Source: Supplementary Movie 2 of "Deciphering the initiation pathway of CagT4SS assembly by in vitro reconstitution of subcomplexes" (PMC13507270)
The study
The authors purify recombinant Helicobacter pylori (strain G27) proteins CagX, CagY and CagM, made in E. coli, and study how these parts of the Cag type IV secretion system behave alone and together, using electron microscopy, mass spectrometry and high-speed atomic force microscopy (HS-AFM).

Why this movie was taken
It is part of the single-molecule description of each protein on its own. No cells are filmed. The sample is CagY PRC-OMCC, a fragment covering the periplasmic ring complex and outer membrane core complex regions, diluted to 0.05 µM in buffer (20 mM HEPES, 100 mM NaCl, pH 7.2) on APTES-treated mica. The first frame is labelled "CagY monomer". There is no fluorescence: colour shows height above the surface, from dark (0 nm) to white (2.5 nm), as on the bar at right. A tip scans the surface repeatedly in continuous mode, 0.08 s per frame. Single panel; printed clock from 0.00 to 27.20 s; scale bar 15 nm.

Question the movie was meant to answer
What does an isolated CagY PRC-OMCC molecule look like, and does its shape or position change over time?

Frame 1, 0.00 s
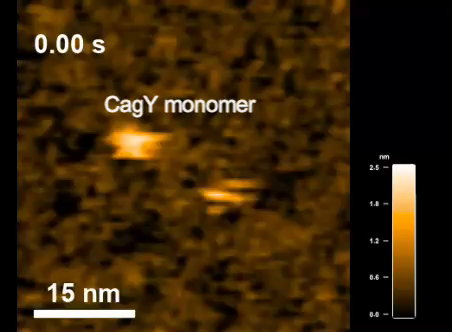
CagY is a large scaffold protein of the Cag type IV secretion system, the envelope-spanning machine with which *H. pylori* delivers the oncoprotein CagA into gastric epithelial cells. Structural work places its VirB10-like C-terminal region in the outer membrane core complex, where many copies line the channel, and another part in the periplasmic ring complex below, both alongside CagX. Here, a fragment covering both regions sits on mica without partners or membrane, so the movie probes which shape and mobility belong to CagY itself, before assembly.

At the start, the protein shows as two raised bodies about 16 nm apart centre to centre. One is compact, roughly 9 by 5 nm and over 2 nm tall, consistent with a folded domain held fairly firmly. The other is lower on average and broken into offset streaks along the scan lines, which suggests that it shifts or is only loosely attached while the tip passes.

The two bodies could be domains of one chain joined by a flexible linker, as the "CagY monomer" label may imply, or two separate molecules. No connecting strand rises above the background, but a thin disordered segment could be missed. Whether they move together in later frames should help decide.

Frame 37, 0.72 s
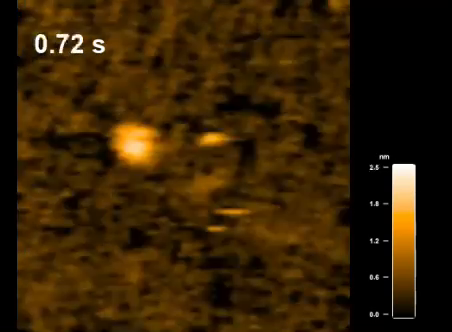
The two parts of CagY behave differently: one stays anchored while the other roams beside it. The larger body holds its place and settles from its initial flattened outline into a round lump about 7 nm across and roughly 2 nm tall, so the earlier 9 by 5 nm outline was a passing one.

The smaller body appears as a single compact lump at 0.24 s, so it is probably a folded domain rather than loose chain. By 0.48 s it breaks into scattered streaks, and at 0.72 s short fragments lie up to about 13 nm apart. The tip is probably catching one domain at several positions during a single 80 ms scan, so it moves faster than the imaging.

At 0.72 s these fragments lie about 12 to 18 nm from the anchored body. Staying within reach favours a flexible tether, though no linker is visible, and a weakly adsorbed second molecule pushed by the tip remains possible.

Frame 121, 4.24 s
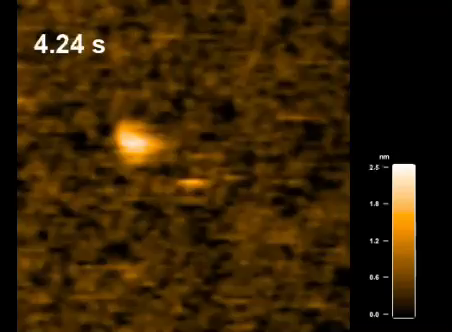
CagY's smaller part alternates between roaming and a first real rest, always on one side of the anchored body, which strengthens the case for one chain with a flexible linker. Fragments come and go from near contact out to about 18 nm. At 2.32 s the smaller part lies against its partner, and at 2.48 s it stands about 9 nm away as a compact lump lower than its partner, which supports a small folded domain.

From 2.56 to 3.04 s it holds one site about 16 nm out for some half a second, scan after scan, so it can stick firmly to the mica. At 3.04 s a second patch lies about 13 nm from it. Probably the domain was just letting go and jumped within that 80 ms scan, since by 3.12 s only scattered streaks remain, although two mobile domains would look similar. At 4.24 s it is back near 11 nm.

The anchored body stays put and near 2 nm tall, but its outline tapers toward the mobile side in several scans. This could be the start of the linker, but the taper varies and no continuous strand is resolved. A second molecule held by weak attraction is less likely but not excluded.

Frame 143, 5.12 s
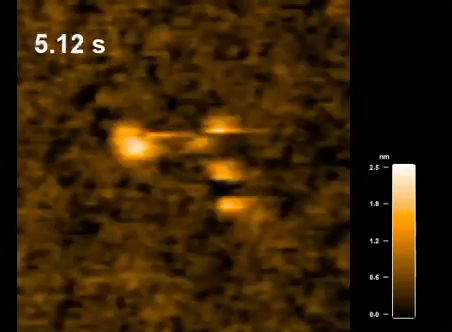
CagY's mobile part explores a wider arc around the anchored body, moving faster than the 80 ms scan yet still staying within reach. It lies about 12 to 16 nm away at 4.40 s, appears as streaks 9 to 18 nm out at 4.56 s, pulls together as a small lump near 12 nm at 4.64 s, almost vanishes at 4.72 s, then returns to roughly 10 to 12 nm by 4.88 s. The near-disappearance is probably a domain moving too fast or lifting off the mica, since it reappears nearby rather than drifting away.

At 5.12 s three main patches, 13 to 18 nm from the anchored body, show it swinging level with its partner. Each spans several scan lines, so one domain probably sticks for a few milliseconds, lets go and lands elsewhere, though several mobile domains remain possible.

A thin ridge now reaches from the anchored body toward these patches. It could be a stretched linker, but it runs along the scan direction in this one frame, so a domain dragged by the tip could also produce it.

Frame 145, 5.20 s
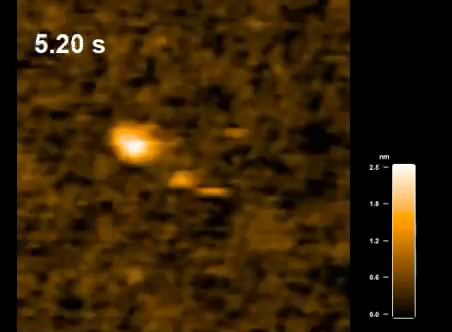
CagY's mobile part has moved inward within one 80 ms scan, from patches 14 to 18 nm out to fragments at about 9, 14 and 16 nm from the anchored body. That body keeps its place and its height of more than 2 nm, so only the mobile part has rearranged.

The fragments are now smaller and lower, two of them just thin streaks, so the domain probably rested more briefly at each spot. The two inner fragments meet almost end to end on successive scan lines, about 5 nm apart. This fits one domain hopping sideways as the tip passed. The fragments scarcely share scan lines, which also favours a single domain, though two fast-moving ones are not excluded.

The ridge seen at 5.12 s is gone, leaving a short, faint taper on the anchored body. It was therefore not a stable strand: a linker briefly stretched, or a domain dragged by the tip, would both fit.

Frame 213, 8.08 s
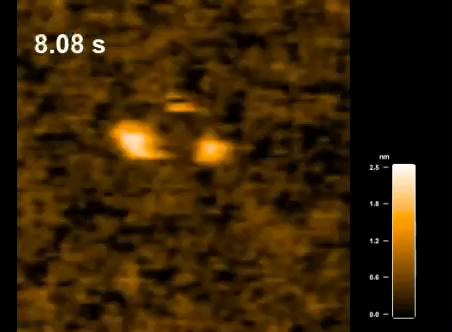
CagY's mobile part rests in one place for a few scans and then resumes hopping, which supports a single small folded domain that sticks to the mica now and then. At 5.76 s it is a compact lump about 16 nm from the anchored body, on a side it had not visited before. By 6.08 s it has crossed some 18 nm, and it holds that spot, about 14 nm out, through 6.32 s.

It then lets go. It is spread out at 6.40 s, untraceable at 6.48 s, and afterwards jumps by many nanometres from scan to scan, for example about 13 nm out at 6.64 s, 19 nm at 6.96 s and 12 nm at 7.04 s, in different directions. At 8.08 s it is a rounded lump about 12 nm away. A thin streak 9 nm out occupies other scan lines, so the same domain probably hopped mid-scan.

Separate bodies also pass by: one near the field's edge at 5.68 s, one about 25 nm away at 6.00 s, and spots 32 to 34 nm away at 7.60 to 7.76 s. They are gone within a few scans, so they are probably loose molecules. The mobile part stays beside its partner throughout, which favours a flexible linker, still unresolved.

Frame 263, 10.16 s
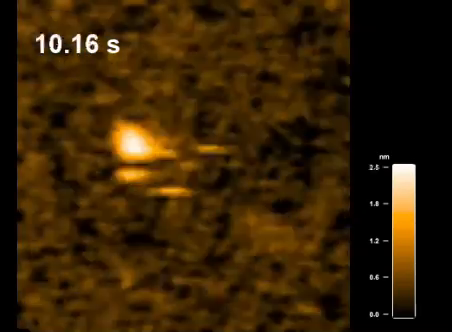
CagY's mobile part keeps roaming fast, with rests that last no more than a scan or two. At 8.40 s it comes in as one lump about 6 nm from the anchored body's centre, almost touching it, but by 8.72 s it is out again as patches about 14 and 16 nm away. The two parts can therefore meet without locking together, which argues against strong attraction between them. It is a lump near 16 nm at 8.80 s, a streak near 21 nm at 8.88 s and a lump near 12 nm at 8.96 s, so a domain can travel some 10 nm between successive scans. By 9.84 s only thin streaks 12 to 18 nm out remain, probably because it rests too briefly to be traced.

At 10.16 s fragments lie about 5, 9 and 11 nm away, the nearest tucked against a flank of the anchored body. They occupy separate scan lines, so one domain probably swung around its partner within 80 ms. The nearest patch could instead be a piece of the anchored body shifted by the tip, though that body keeps its place and height. The linker remains unresolved.

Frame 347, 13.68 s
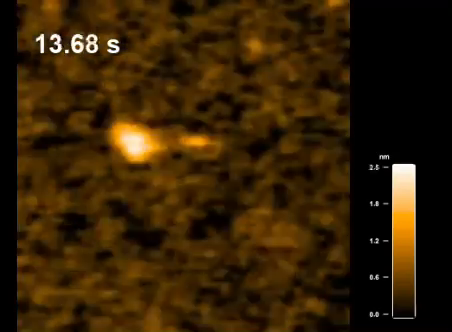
CagY's mobile part makes its longest stop so far and then goes back to fast roaming, as expected for a tethered domain that sometimes finds a sticky site on the mica. From 10.72 to 11.68 s it stays as a compact lump at one spot about 16.5 nm from the anchored body, in every scan checked, for about one second. It lets go by 11.76 s, leaving streaks that move about, and stands near 12 nm at 12.32 s. It lies against another flank of its partner at 12.48 s and touches it again at 12.72 and 12.96 s. It nearly vanishes at 13.04 s, is a lump about 20 nm away at 13.60 s, and is a thin streak about 9 nm out at 13.68 s.

The whole lump at 12.48 s lies close to the near patch at 10.16 s, making it less likely that the patch was a displaced piece of the anchored body, which again holds its place and height.

If a linker joins them, the 16.5 nm separation leaves a gap of roughly 11 nm, needing at least about 30 extended residues. In cryo-EM maps of the whole complex, 73 residues between CagY's two structured parts were not resolved (PMC7511236), enough to cover it. No strand is seen crossing the gap here.

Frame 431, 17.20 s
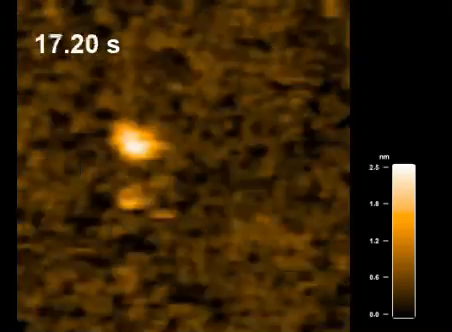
CagY's mobile part swings more than a quarter turn around the anchored body and then works close to its partner in that new sector, as a domain on a slack tether could. It is a lump about 9 nm out at 14.24 s on the side it favoured before, is lost for a few scans, and reappears near 10 nm in the new sector at 14.64 s. It pauses as a small lump near 11 nm at 16.00 and 16.08 s, moves in to about 7 nm at 16.16 s, and at 16.48 s lies against the anchored body. By 17.20 s it appears as two lower patches about 9 and 11 nm out, probably one domain hopping mid-scan. Contacts and near contacts are now much more common than before, so either this sector favours meeting or the mica there holds the domain close.

Streaks fill much of the gap in several scans, as at 15.44 and 16.56 s. They could be the domain darting inward or a moving linker, but scattered streaks farther off at 16.56 s point to some scan disturbance or loose material.

The anchored body stays put. Its taper lengthens at 14.24 s, but at 16.00 s still points along the scan direction, away from the domain's new position. This weakens my earlier reading of it as the linker's start; tip drag or the body's own shape fits better.

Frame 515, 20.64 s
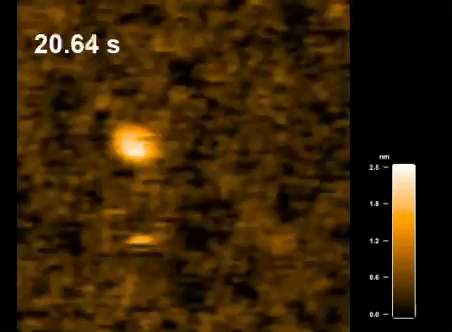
CagY's mobile part stays in the half-turn it entered earlier, repeatedly touching or nearly touching its partner and then swinging out, as expected for a domain on a slack tether. At 17.36 and 17.52 s it sits about 4 to 5 nm from the anchored body's centre. At 17.76 s it is again a lump against that body, yet streaks on other scan lines lie 9 to 12 nm out, so one domain probably made the excursion within a single 80 ms scan. It rests as one compact lump near 11 nm at 18.32 s, works round to a farther flank as a lump about 8 nm away at 18.72 s, and shows as patches and streaks about 9 to 16 nm out at 19.52 s. By 20.64 s a thin streak remains, about 15 nm away.

The anchored body lengthens at 19.92 s and broadens at 20.08 s, probably because the mobile domain overlaps it, and is compact again at 20.64 s without having moved. From about 14.6 to 20.2 s the parts meet in more than a quarter of scans, against about one in 25 before, but never for more than about three scans running. This allows weak, short-lived attraction, or a sticky patch of mica beside the anchored body, but not strong binding.

At 18.32 s the mobile lump tapers in the same direction as its partner, supporting tip drag, rather than a linker, as the taper's cause.

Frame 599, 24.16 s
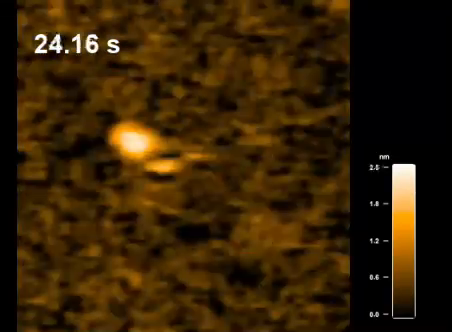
CagY's mobile part makes its farthest and longest excursion, then swings back toward the side it favoured early on, as expected for a domain that pivots freely on a tether. It rests as one compact lump about 13 nm from the anchored body from 21.20 to 21.36 s. At 21.76 s the whole lump stands about 20 nm away, and it works at 19 to 21 nm until 22.16 s. At 22.32 s patches lie as far as 24 to 25 nm, the greatest reach so far on the usual side, and by 22.40 s the main patch is back near 17 nm.

It then comes right in: about 8 nm at 22.56 s, and end to end with the anchored body at 22.72 s. At 23.04 s it is spread over patches 10 to 16 nm out on its earlier side, at 23.12 s it is one lump about 9 nm away, and at 24.16 s it almost touches its partner, about 6 nm away. Contact again does not last.

A centre separation of 24 nm would need roughly 50 extended residues, still within the 73 unresolved ones reported between CagY's structured parts (PMC7511236). A brief visit by another molecule could also explain the farthest patches. Separate streaks at the field's edge at 21.04 and 23.12 s probably come from such a neighbour.

The anchored body stays put. Its taper at 21.28 s points away from the mobile domain, further evidence that it is not the linker.

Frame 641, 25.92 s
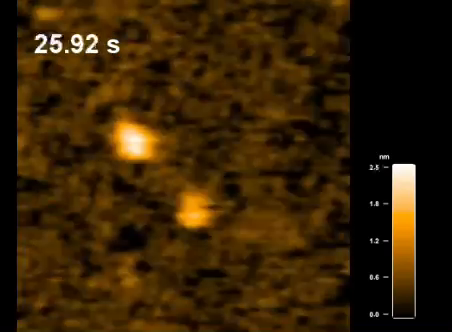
CagY's mobile part swings from near contact out to long reach within a quarter of a second, then comes to rest partway back, as a slack tether would allow. From about 6 nm at 24.16 s, it appears at 24.40 s as streaks about 16 to 19 nm out, spread over some 13 nm of surface on separate scan lines. This is far, though short of the 24 nm seen at 22.32 s.

It stands as a compact lump about 14 nm away at 24.64 s and near 15 nm, in a different direction, at 24.72 s. It is mostly streaks from 25.12 to 25.60 s, apart from one compact rest near 12 nm at 25.28 s, reaches about 19 nm as thin streaks at 25.76 s, and at 25.92 s is again one compact lump about 14 nm away. The recurring single outline favours one folded domain that sticks briefly to the mica and releases.

The anchored body keeps its place and height, its pointed side facing away from its partner. No linker is resolved, so a weakly held second molecule remains possible.

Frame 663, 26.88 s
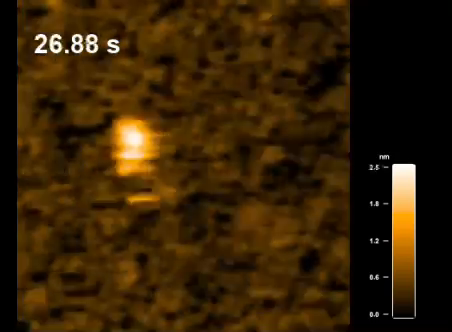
CagY's mobile part leaves its resting spot, roams too fast to trace, then swings in to touch its anchored partner, repeating the stick, release and contact pattern expected of a tethered domain. It shifts from 14 to about 11 nm out as a compact lump at 26.08 s and nearly vanishes at 26.24 s. From 26.40 to 26.64 s little more than thin streaks remain, about 10 to 17 nm away, and at 26.72 s a streak lies near 19 nm.

At 26.88 s a lower lobe lies against the anchored body, about 4 nm from its centre, while a streak about 9 nm out occupies other scan lines. One domain probably moved between these spots in under 10 ms, given 80 ms per full scan, so this contact was also brief.

The anchored body keeps its place and height, so its lengthened outline probably reflects overlap with the mobile domain rather than unfolding. A displaced piece of its own edge is possible, and no linker is resolved.

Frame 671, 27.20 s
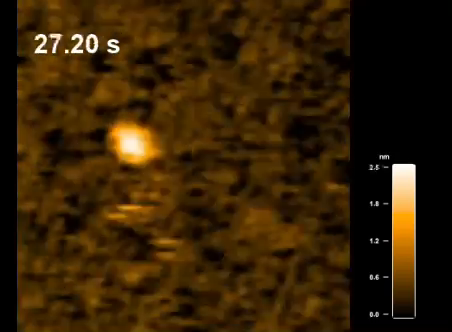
CagY's mobile part repeats its cycle of roaming, sticking and releasing to the end of the movie. From contact at 26.88 s it moves to small streaks about 11 nm out at 26.96 s. It then rests as one compact lump about 10 nm from the anchored body at 27.04 and 27.12 s, lower than its partner. By 27.20 s it has let go, leaving thin streaks near 10 and 16 nm on separate scan lines, as one domain hopping within a scan would.

At 27.12 s a faint low ridge runs from the resting lump toward the anchored body. It crosses scan lines, so drag along the scan direction explains it less well than the earlier tapers. It is perhaps a glimpse of the linker; disordered chains imaged this way on mica are only about 0.5 nm high (PMC9776203). But it barely rises above background, is gone 80 ms later, and could be the domain shifting.

Over 27 s, the anchored body keeps its place and height while its partner roams mostly within about 18 nm, with rare excursions to about 20 to 24 nm. This best fits two folded parts joined flexibly, though a weakly held second molecule is not excluded.

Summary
CagY is a scaffold protein of the Cag secretion system. This isolated fragment, seen without CagX, CagM or membrane, behaves like two folded parts joined by a flexible tether. One part stays anchored on the mica for all 27.2 s, about 7 nm across and 2 nm above its surroundings after its flattened start. The other, about 1.5 nm tall when at rest, sticks, releases and lands elsewhere. It often moves faster than one 80 ms scan, so it shows as separate patches (5.12 s) or thin streaks (13.68 and 27.20 s). Most rests last one or two scans, but it held one site from 2.56 to 3.04 s, another from 6.08 to 6.32 s and a third for a full second, 10.72 to 11.68 s. From 14.64 s it occupied a different sector, where contact became common, and by 22.56 s it swung back. It touched its partner clearly at 2.32, 12.48, 16.48, 22.72 and 26.88 s without staying. It lies mostly within 18 nm, with rare excursions, the farthest to about 24 nm at 22.32 s. The linker itself was never firmly resolved.

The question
The movie answers partly. It clearly shows change over time: the anchored part keeps its place while the other repeatedly changes distance and direction (compare 0.00, 5.12, 11.28 and 22.72 s). Overall shape therefore varies from nearly compact (22.72 s) to extended (21.76 s). Two folded parts on a flexible linker best fit an isolated CagY molecule. Compact lumps at 10.72 to 11.68 and 25.92 s support a single mobile domain, and unrelated bodies that passed by (6.00, 7.60 s) were gone within a few scans while this one stayed for 27 s. The movie does not prove that one chain joins them, because the ridges at 5.12 and 27.12 s were fleeting, and a weakly held second molecule remains possible. In the companion movies, molecules labelled as CagX and CagM monomers also show a fixed part with a mobile partner, so this behaviour is not special to CagY. Nor does the movie identify which part belongs to which complex.

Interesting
1. The separation fits CagY's known linker. At rest the centres are on average about 13 nm apart, or about 11 nm after allowing for the size of the parts. In other disordered proteins on mica, the average span follows chain length (PMC9776203), and 11 nm suggests about 80 residues. In cryo-EM maps 73 residues between CagY's ring and cap parts are unresolved, and CagX and CagY bridge the 17-fold ring and 14-fold cap (PMC7511236). That this linker helps absorb the mismatch is plausible, but not shown here. Confidence: moderate for a tether, low for this role. Test: shorten the linker, then measure reach by HS-AFM and assembly in bacteria.

2. Contacts are brief but not evenly spread in time: more than a quarter of scans from 14.6 to 20.2 s, about 4% otherwise. The two parts may attract weakly in one orientation, or the mica beside the anchored part may be sticky. Brief contact would leave surfaces free for CagX or other CagY copies. Confidence: moderate that binding is weak, low for cause and consequence. Test: repeat on many molecules, with and without CagX, plus single-molecule FRET in solution, free of tip and surface.

3. Only one part holds firmly to the mica. The parts may differ in surface charge or size. Confidence: high for the difference, low for its cause. Test: tag each part, image each alone, vary salt and surface, and check whether scanning force changes the mobility.

